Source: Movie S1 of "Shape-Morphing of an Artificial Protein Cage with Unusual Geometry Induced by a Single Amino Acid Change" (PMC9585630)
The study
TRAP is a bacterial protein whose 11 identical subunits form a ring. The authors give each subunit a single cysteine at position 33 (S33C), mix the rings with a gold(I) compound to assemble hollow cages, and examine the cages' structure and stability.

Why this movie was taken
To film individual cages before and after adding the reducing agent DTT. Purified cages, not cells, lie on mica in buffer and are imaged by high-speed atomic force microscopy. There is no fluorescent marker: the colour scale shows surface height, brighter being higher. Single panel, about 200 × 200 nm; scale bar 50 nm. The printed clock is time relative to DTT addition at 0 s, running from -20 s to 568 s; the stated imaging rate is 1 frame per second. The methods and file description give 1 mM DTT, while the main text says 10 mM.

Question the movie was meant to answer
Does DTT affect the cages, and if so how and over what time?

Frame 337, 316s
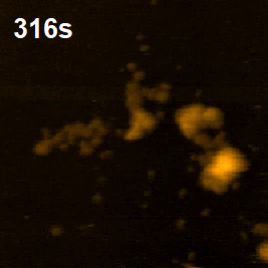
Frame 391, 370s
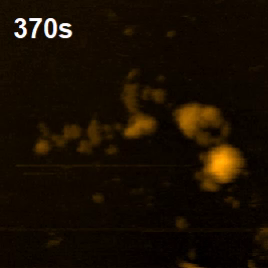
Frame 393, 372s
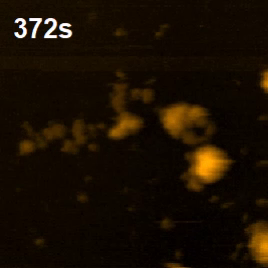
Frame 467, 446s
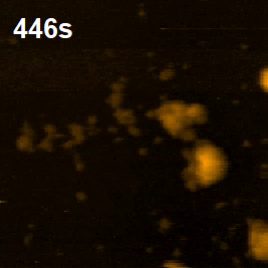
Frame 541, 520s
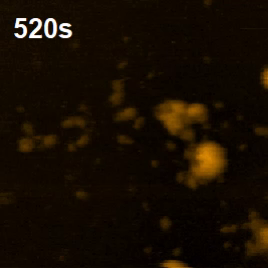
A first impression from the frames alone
The standing part of the edge cage roughly coincides with the strip not previously scanned, and it fails after scanning reaches it. Seen: the in-view flank of this cage falls to low fragments at about 326-350 s. When the field shifts by about 10-12 nm at 372 s, a tall body appears just beyond those fragments, in a strip about as wide as the shift. Once scanned every second, it holds to 446 s, then drops to about half its height at 483-500 s. A second tall object exposed by the same shift keeps its height until it leaves view at about 546 s. Inference: tapping may strongly help remove shells already weakened by DTT, so lifetimes seen by AFM could be shorter than in solution. This is a within-movie comparison of scanned and unscanned protein that the notes treat only as another one-sided opening.

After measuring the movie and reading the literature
Half-open cage happens to sit at scan border
One protein cage cut by the edge of the filmed area stood tallest just beyond the area the microscope tip had touched, but that part was itself already about half gone and no taller than one of the four fully filmed cages, so one cage cannot show whether the tip helps to break cages.

The test this claim needs, matched scanned and never-scanned cages at the same DTT time with varied tapping force, cannot be run here: only one cage crosses the border usably, against four scanned throughout.

These hollow cages are protein rings joined by gold; DTT removes the gold and they open over minutes. The first reader saw that a cage cut by the frame edge had lost its visible side, and that when the field moved at 372 s a taller part stood where the tip had supposedly not been.

Seen: the field physically moved by about 11 nm. The visible flank fell at about 329 s. The rim of the standing part lies within about 1.5 nm of the last border. Its inner part fell at about 486-494 s.

Several measurements weaken a tip explanation. Drift had already carried the inner strip under the tip in 100-343 frames. The newly seen part reached at most 0.45 of the height scale, against 0.8 or more for intact cages, and one cage tapped throughout (D) was as tall. Three of four scanned cages were part standing and part low with no border near them, and D lost the same side. In the first minute of scanning, the new part declined like protein of equal height in C and D (0.83 against 0.89 and 0.89).

Others support it. The rim match has about a 12% chance under simple uniform placement. At matched positions the new part was taller than three of four scanned cages. By the end of exposure it kept only 0.51 of its height, against 0.87 and 0.74 in C and D. The edge rim had also retreated further than D's. Yet within the edge cage the part scanned earlier then lost more than the never-scanned part, which may simply reflect its place at the rim.

I read this as ordinary partial opening at the frame edge (about 60%); tip help is about 25%, edge imaging about 10%. The cause is untested. Tapping alone left two of two DTT-free cages standing, but that does not test weakened ones. Tip-free mass photometry looks slower than the AFM but ignores broken cages and uses another dose; gels show that DTT breaks cages without a tip.

Figure 2b shows half-open cages but no frame from the exposed period, and the passages read do not discuss the tip. Tip-driven dissociation is known, with an unimaged-neighbour control for adenovirus and a quantitative HS-AFM assay. Only the incidental match in one cage would be new. A never-scanned zone imaged once at a fixed DTT time would decide it.

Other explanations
1. Tapping removes DTT-weakened protein and set this rim: about 27%. FOR: the four points listed as AGAINST above; tip-free mass photometry looks slower (mean of >0.9 MDa particles 1.8 -> about 1.35 MDa in about 820 s at 1.8 mM DTT). AGAINST: unscanned side already half lost; D keeps a tall part through the movie; within the edge cage the late loss is greater in the part already scanned earlier (0.39 kept) than in the never-scanned part (0.51), though the earlier-scanned part also lies at the rim; early decline equals C and D. Fig S1 ignores broken cages and uses another dose. Bulk gels show that DTT alone degrades cages from 0.07-0.7 mM (band weaker, lower bands appear), without any tip, though not on this time scale.
2. Edge imaging effects (tip broadening, feedback lag, unreported overscan beyond the saved image): about 10% as main cause. FOR: the same columns near the border read 0.05 then about 0.13 across the shift, within about 1 px registration error. AGAINST: the body stays well inside the new frame.
3. Digital crop or drift correction: rejected, about 1% (row-graded shift, no blank border, full 200 nm shown), although Methods mention registration.

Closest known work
Nearest: PMC3595926 (opened): repeated AFM imaging at ~100 pN dismantles adenovirus while neighbours outside the repeatedly imaged particle stay intact; same logic, proper control, no chemical trigger. PMC7496922 (opened): HS-AFM scanning disrupts streptavidin-biotin depending on line rate and set point. PMC5684232 (opened): complete separation of proteasome alpha7 rings attributed to tip disturbance. PMC9052746 (opened): related TRAP gold cage filmed by HS-AFM with 3 mM DTT; no scan-border comparison in the passages read. PMC13031453 (opened): review of mechanical fatigue. PMC5064368 (opened): vault cages followed by AFM during pH change. Left as new: only the incidental rim-border match in one DTT-treated cage, which is not demonstrated to be causal.

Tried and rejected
Top-edge, bottom-edge and upper-right objects as further unscanned samples: rejected, because cut-edge height follows drift. Digital-crop origin of the shift: rejected. Repeated frames: none. Whole-field registration (14.4 px) differs from bands (mostly 14-15), so the border is uncertain by about 1 px. Displayed heights of C, D and the edge body all fall after frame 400, so small declines are not read as failure. Box C in a check included D; the corrected series is in a check. Added at the check: matched-height decline, matched-position height and uniform-placement chance; two of these went partly against my reading, and its probability was lowered from 70% to 60%.

